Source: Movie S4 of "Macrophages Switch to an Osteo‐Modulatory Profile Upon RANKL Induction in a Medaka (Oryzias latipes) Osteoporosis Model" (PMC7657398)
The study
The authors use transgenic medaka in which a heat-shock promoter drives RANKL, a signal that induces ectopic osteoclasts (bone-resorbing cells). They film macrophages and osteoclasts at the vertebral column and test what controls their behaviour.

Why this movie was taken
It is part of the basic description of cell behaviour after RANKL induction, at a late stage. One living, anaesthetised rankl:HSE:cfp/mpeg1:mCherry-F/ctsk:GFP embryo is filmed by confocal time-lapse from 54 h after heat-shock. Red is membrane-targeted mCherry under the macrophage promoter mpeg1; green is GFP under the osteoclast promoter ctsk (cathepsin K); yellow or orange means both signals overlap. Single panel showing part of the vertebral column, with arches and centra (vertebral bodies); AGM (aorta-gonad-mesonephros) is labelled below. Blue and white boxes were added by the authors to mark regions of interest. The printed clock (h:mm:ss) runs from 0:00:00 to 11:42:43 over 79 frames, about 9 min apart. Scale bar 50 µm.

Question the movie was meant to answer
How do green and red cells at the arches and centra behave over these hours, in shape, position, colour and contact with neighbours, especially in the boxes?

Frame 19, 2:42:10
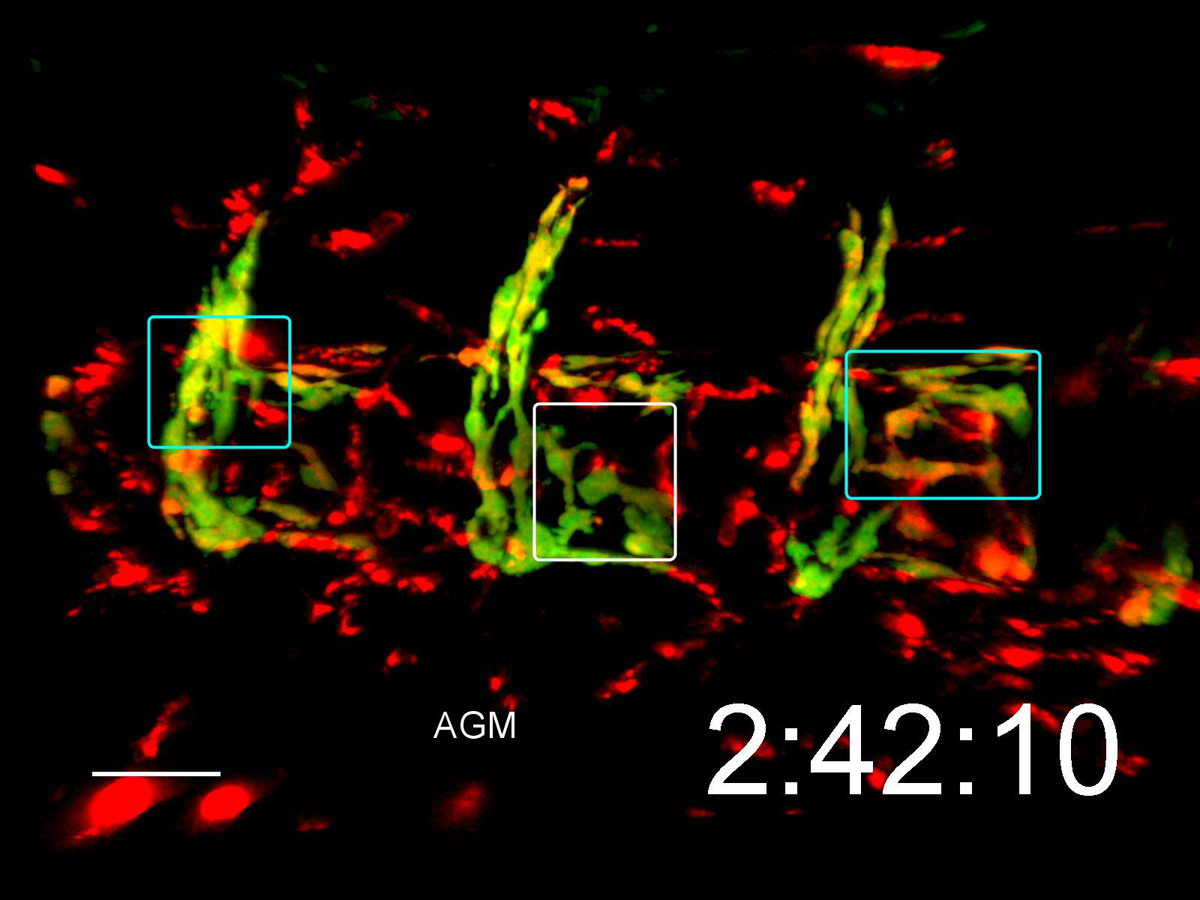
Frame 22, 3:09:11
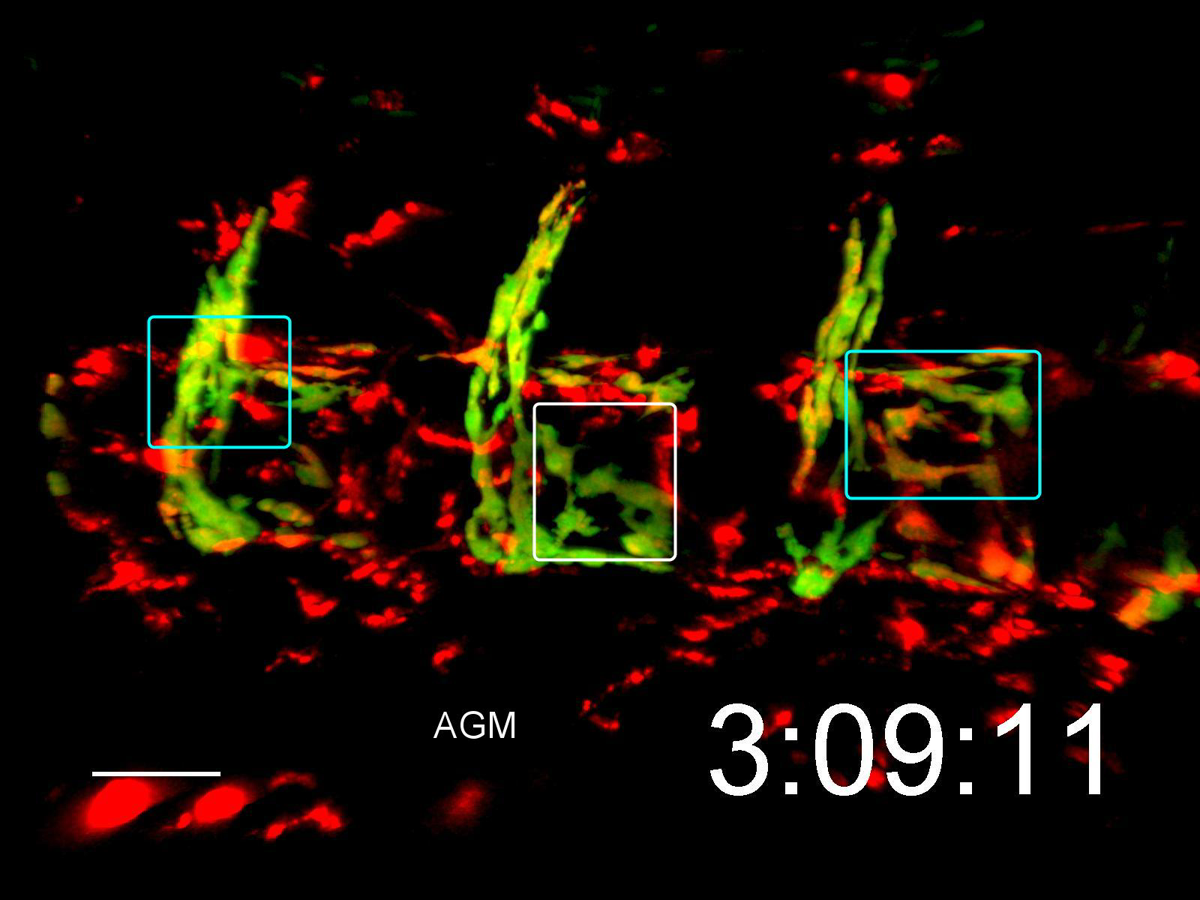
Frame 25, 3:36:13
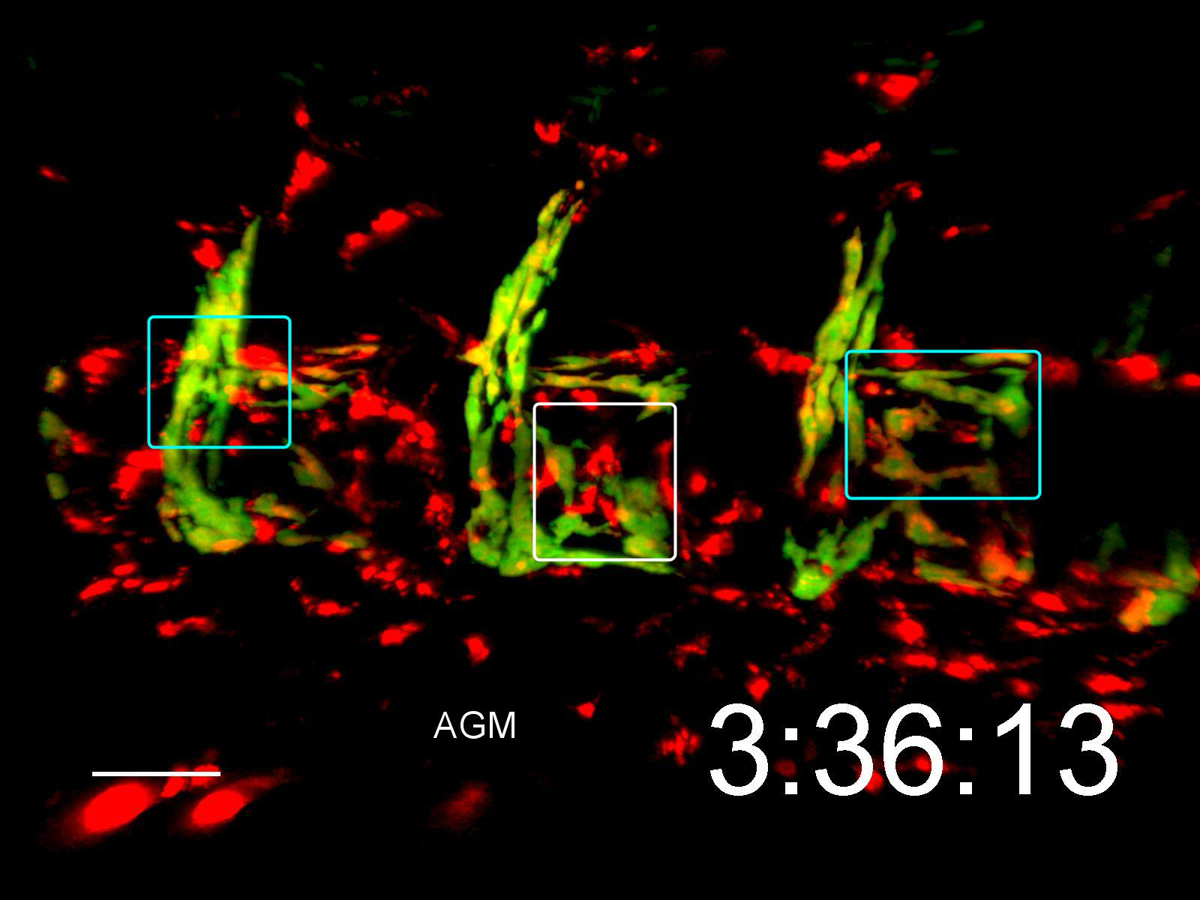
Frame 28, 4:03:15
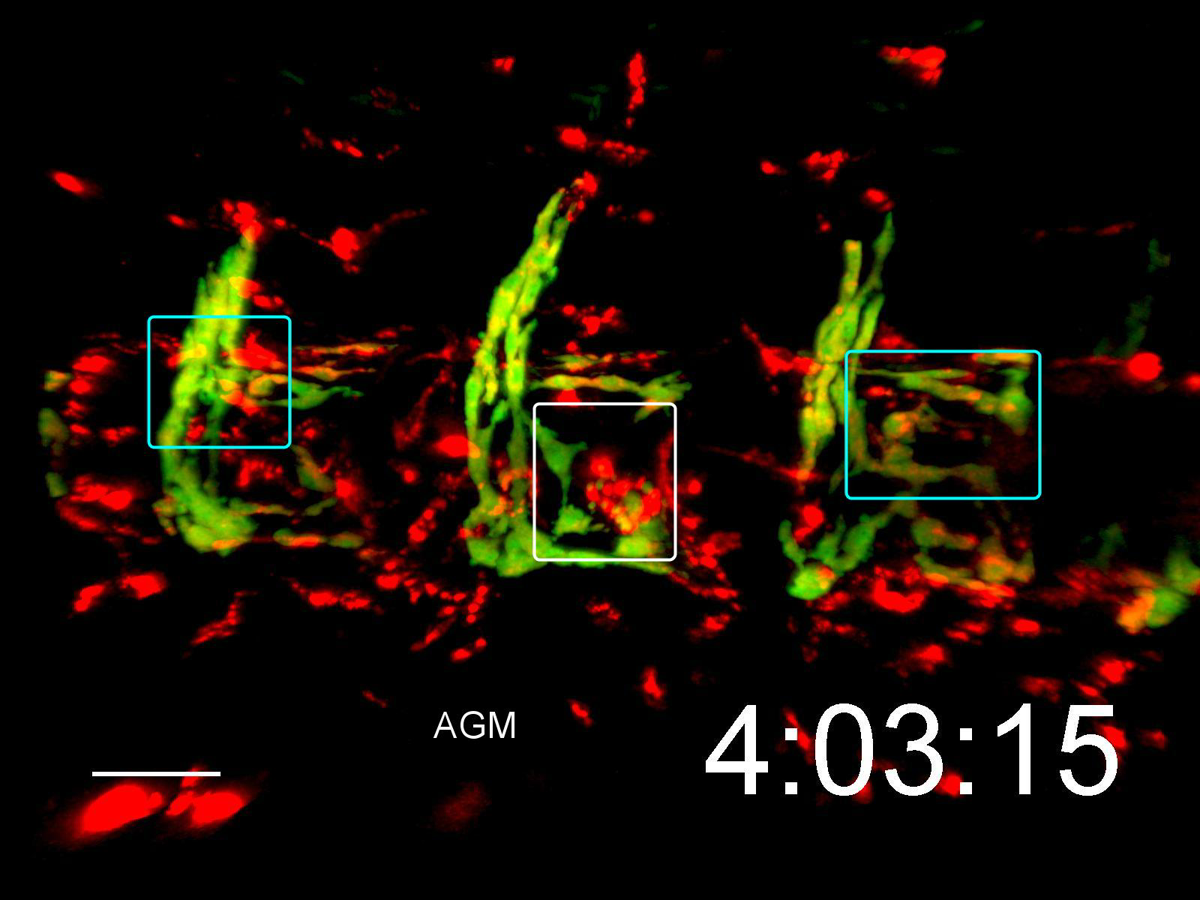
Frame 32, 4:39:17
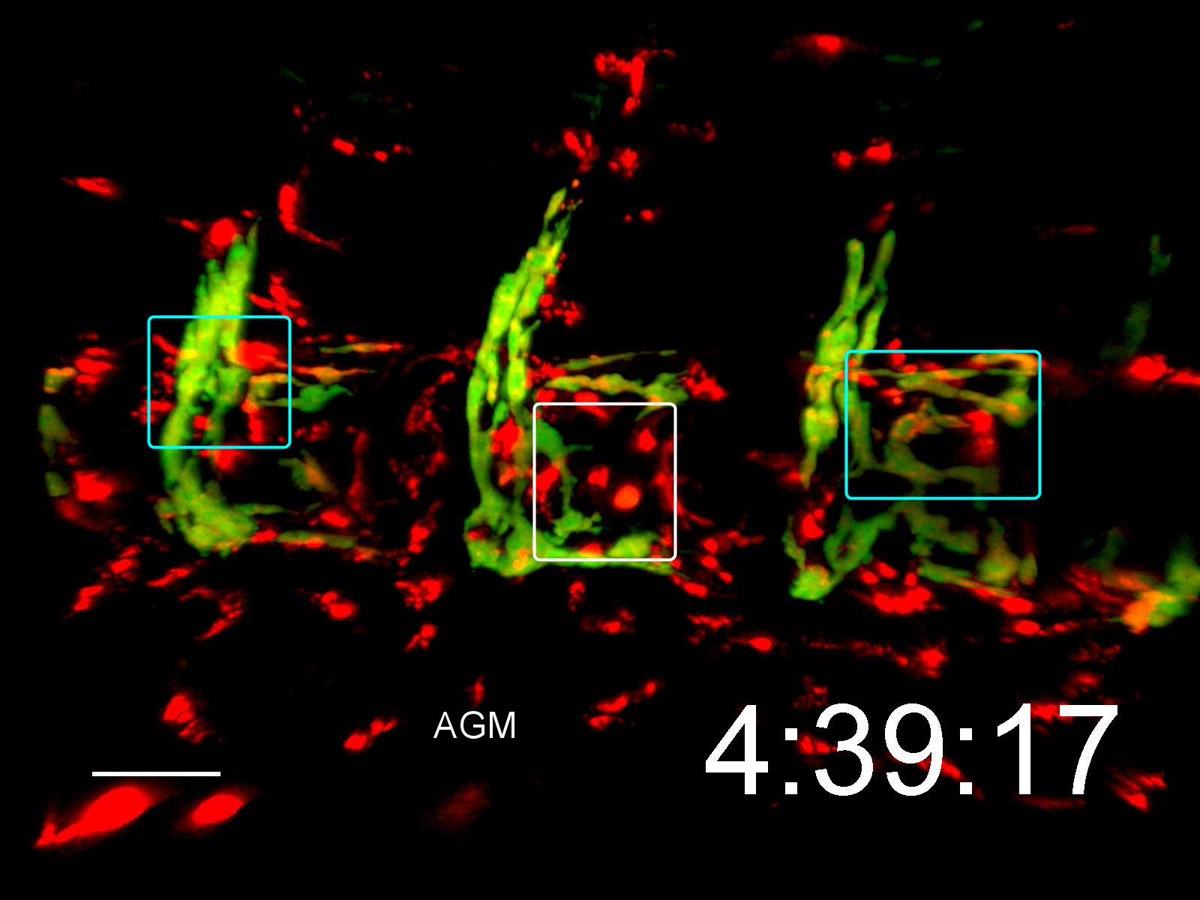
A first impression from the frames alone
One centrum osteoclast breaks into round beads inside a macrophage cluster and disappears. In the frames, the ctsk-positive band compacts and sheds specks at 3:36. By 4:03 it is about ten round beads inside a tight mpeg1 cluster, and these fade by about 4:30. It is the only apparent loss of a whole osteoclast in the film. The sequence fits death with efferocytosis. Fission into motile daughters fits less well, because no ctsk-positive piece is seen moving off and spreading. Engulfment and death themselves are inferred.

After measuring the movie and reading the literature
Macrophages swallow a dying osteoclast
In one living fish, one bone-resorbing cell breaks into round beads among macrophages, and the remains collect into a ball that dims and travels with a macrophage, an event the authors themselves labelled as apoptosis.

What cannot be tested comes first. This cell carries no death marker, the movie is a maximum projection with saturated red, and frames are 9 min apart. Death and true internalisation are inferred; cause is untested.

The event itself is real, once in this movie. In the white box a broad ctsk-positive band is whole until 3:18 (frame 23). Macrophages touch it at frame 24, specks detach at 3:36, and by 3:54-4:03 it is a cluster of round beads about 3 um wide. Local green falls from about 415k to 106k between frames 24 and 35; whole-field green and the dorsal band hold steady, the neighbouring cell dips only modestly, and the field does not drift.

The beads do not just fade. By 4:12-4:21 most are replaced by one sphere of about 8.5 um coinciding with a bright red cell. It dims to just over half its green in five frames, shifts about 19 um with that red cell, and is lost after 5:06. Cargo-free macrophages are dark in green, so this is not bleed-through. Fused beads or one large remnant cannot be told apart.

Apoptosis with macrophage clearance fits best. A second event, in Movie S3, ends the same way, so the count is two events in two of the movies. The paper stains cleaved caspase-3 in a beaded osteoclast. Fission into osteomorphs is unlikely by the mouse study's criteria of size, volume and macrophage influx, though the final sphere is larger than 5 um and moves; it dims and travels with a macrophage.

Do macrophages start the break-up? Contact comes first by one frame here, but in Movie S3 small pieces separate at frames 48-51, before macrophages touch at frame 53. So contact-first holds in one of two events. Macrophages also touched this same target at frames 1-12 and 17-19, and the neighbour many times, without break-up. The data lean towards death first.

The first reader's 'only loss in the film' is not established. A scan flagged other sites; the two I viewed show retraction, fading or movement without bead clusters, and the rest were not viewed.

The main claim is not new. The caption of this movie calls the white box an apoptosis event, and the abstract, Results, Fig. 2 legend and Fig. S2 describe clearance. What is left is the timing and a single carried-off sphere, seen once, resembling phagosome pooling in zebrafish microglia. Faster, z-resolved imaging with an annexin V reporter would test both.

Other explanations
1. Osteoclast fission into osteomorphs: about 3%. For: RANKL setting, one cell becomes many pieces. Against: round ~3 um pieces, green collapses, no piece seen respreading, macrophage influx. The mouse study separates laser-induced apoptosis (<5 um, round, non-motile, volume to zero, macrophage influx) from fission (>5 um, motile, volume kept, immunologically silent). Counter-measurement: the final sphere is about 8.5 um and moves; but it dims and travels with a red cell.
2. Macrophages kill or dismantle a viable osteoclast (phagoptosis): about 6%. For: contact-first by one frame in 1 of 2 events (S4). Against: S3 has pieces separated before contact; earlier contacts with the same S4 target at f1-12 and f17-19 did not break it; the neighbour survived many contacts. Cause is untested; 9-min gaps hide early shedding.
3. Focus loss, bleaching or exit from the stack: <2%; neighbours and whole field stay bright.
4. Beads only overlap macrophages in projection: possible for any single bead; less likely for the sphere, which stays with a red body over f30-35.

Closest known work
Nearest: PMC7657398 (opened; source), the same event, named by the authors. Left over: contact timing and the dimming sphere, n=1 each in S4.
PMC7938889 (opened, passages; mouse osteomorphs): same fragment signature and macrophage influx, but death was laser-induced and no spontaneous apoptosis was detected in >130 h; here it is spontaneous in RANKL-induced fish.
PMC13250125 (opened, passages): describes zebrafish microglial phagosomes fusing into one gastrosome; resembles the sphere, but brain microglia, neurons and a characterised compartment.
PMC4770141 (opened, keyword passages): medaka RANKL osteoclast imaging; passages returned did not describe clearance.
PMC9205596 and PMC7612538 (search abstracts only): fly phagoptosis and fly efferocytosis imaging.

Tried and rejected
Drift, repeats and bleaching rejected. Red-to-green bleed rejected. Fission disfavoured. Macrophage-first as a rule rejected: 1 of 2 events, S3 sheds pieces before contact, and earlier contacts in S4 were harmless. The S3 automatic speck count was too noisy to time beading (0-2 per frame in f40-55); the S3 order rests on inspection. The tile scan for other losses gave 367 overlapping hits including clock artefacts; only two regions were inspected. Strict bead count undercounts. Checks were failed scripts.

